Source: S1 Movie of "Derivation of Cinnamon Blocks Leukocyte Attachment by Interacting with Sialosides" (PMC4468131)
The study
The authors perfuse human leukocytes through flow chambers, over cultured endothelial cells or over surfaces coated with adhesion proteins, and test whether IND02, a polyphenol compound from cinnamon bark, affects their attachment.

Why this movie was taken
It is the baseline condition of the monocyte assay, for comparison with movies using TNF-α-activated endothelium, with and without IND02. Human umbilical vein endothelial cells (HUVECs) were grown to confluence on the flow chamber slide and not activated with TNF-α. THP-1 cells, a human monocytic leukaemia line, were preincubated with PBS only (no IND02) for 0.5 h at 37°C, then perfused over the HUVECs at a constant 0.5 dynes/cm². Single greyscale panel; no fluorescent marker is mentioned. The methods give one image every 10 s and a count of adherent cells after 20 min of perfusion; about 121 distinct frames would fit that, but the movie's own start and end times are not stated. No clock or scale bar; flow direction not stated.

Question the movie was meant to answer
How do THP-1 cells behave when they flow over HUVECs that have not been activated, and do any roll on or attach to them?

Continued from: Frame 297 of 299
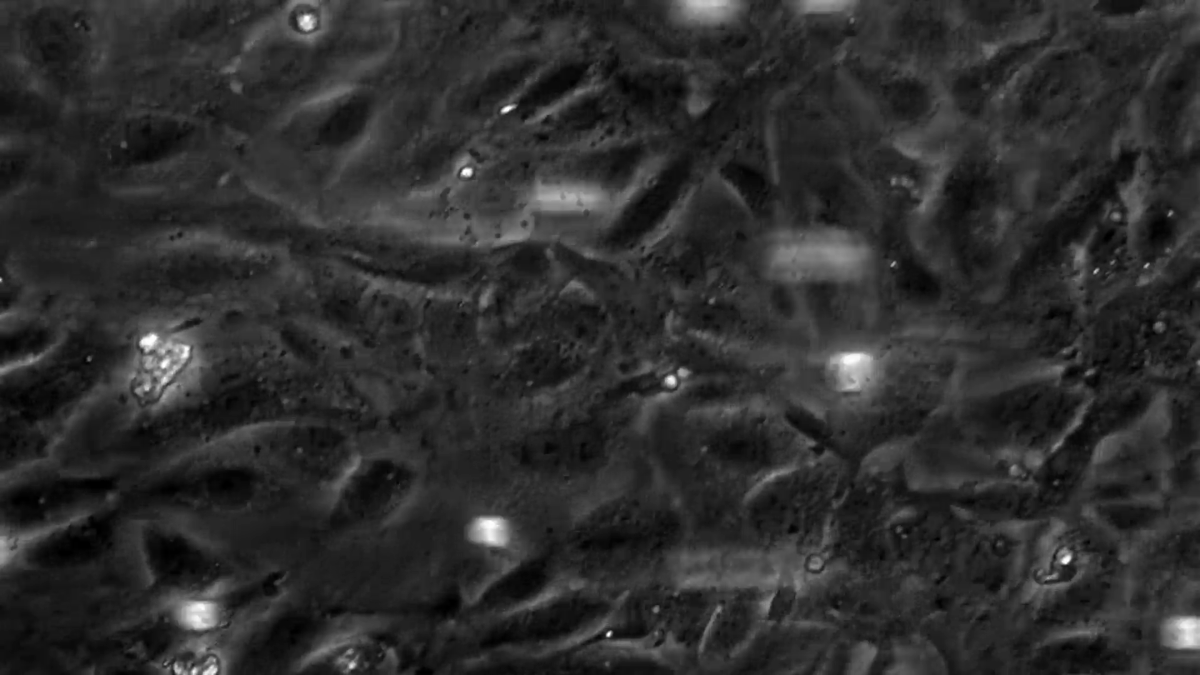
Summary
Resting HUVECs kept a largely confluent monolayer while THP-1 monocytes streamed over it without accumulating. The 299 frames hold 121 distinct images, which fits 20 min at one every 10 s, or about 4 s per frame. No cell was in transit at frame 1; the first arrived within about 25 s (by frame 7), and waves of up to about twenty then passed to the end, mostly smeared along the flow axis. Some looked crisp and nearly stationary (frames 81, 123 and 200, about 5.5, 8 and 13 min), but none stayed. In inflamed vessels, E-selectin and VCAM-1 slow monocytes before integrin-mediated arrest; unstimulated HUVECs show low ICAM-1 and barely detectable VCAM-1 and E-selectin (PMC4991464), which probably explains the poor capture, though none was measured here.

The small ring-like body near the field edge was already there at frame 1 and is not an arrest. A granular clump lodged at about 45 s and then travelled about four monocyte widths, most of it by frame 89 (about 6 min). A dark endothelial border, present from the start, was covered by a sliding body, uncovered at about 6.5 min, and largely closed by frames 252–262 (about 17 min).

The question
THP-1 cells pass over non-activated HUVECs without firm attachment or convincing sustained rolling. The answer is clear for lasting attachment: no new monocyte holds its place, and near-empty views at frames 205, 215 and 230 exclude hidden accumulation in this field. In the companion TNF-α movie, the same persistence test finds about 14 held bodies after some 3 min and 44 at the end, and about 31 with TNF-α plus IND02. The capture depends on activation rather than on delivery of cells. For rolling, the answer is partial: images 10 s apart would reveal slow rolling but could miss subsecond tethers or fast rolling, and same-lane matches between successive views are no clearer than chance. One field per condition, without a marker, cannot show which molecules are missing.

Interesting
1. *Attached bodies slid along the flow axis.* One small body moved about one and a half monocyte widths before coming off between frames 99 and 101, soon after a cell or aggregate overlapped it; the clump moved the same way. Flow probably runs in this direction. The movement is certain, but drag, collision and transport by the HUVEC beneath are not separated. Fiducial tracking and a flow-stop would do so.

2. *A lobe on the central body swelled and retracted.* It is plain from about frame 69 and collapses between frames 146 and 156, in about 40 s. Blebbing of a stressed or dying endothelial cell is my best guess, with moderate confidence. Annexin V and a viability dye would test it.

3. *Some monocytes were nearly stationary for one image.* Two in frame 200 stayed crisp while others smeared, then left. They may have made brief tethers through low ICAM-1 or other ligands, or merely skimmed the surface; confidence is low. High-speed imaging with ICAM-1, VCAM-1 or integrin blockade, plus passive beads, would distinguish them.

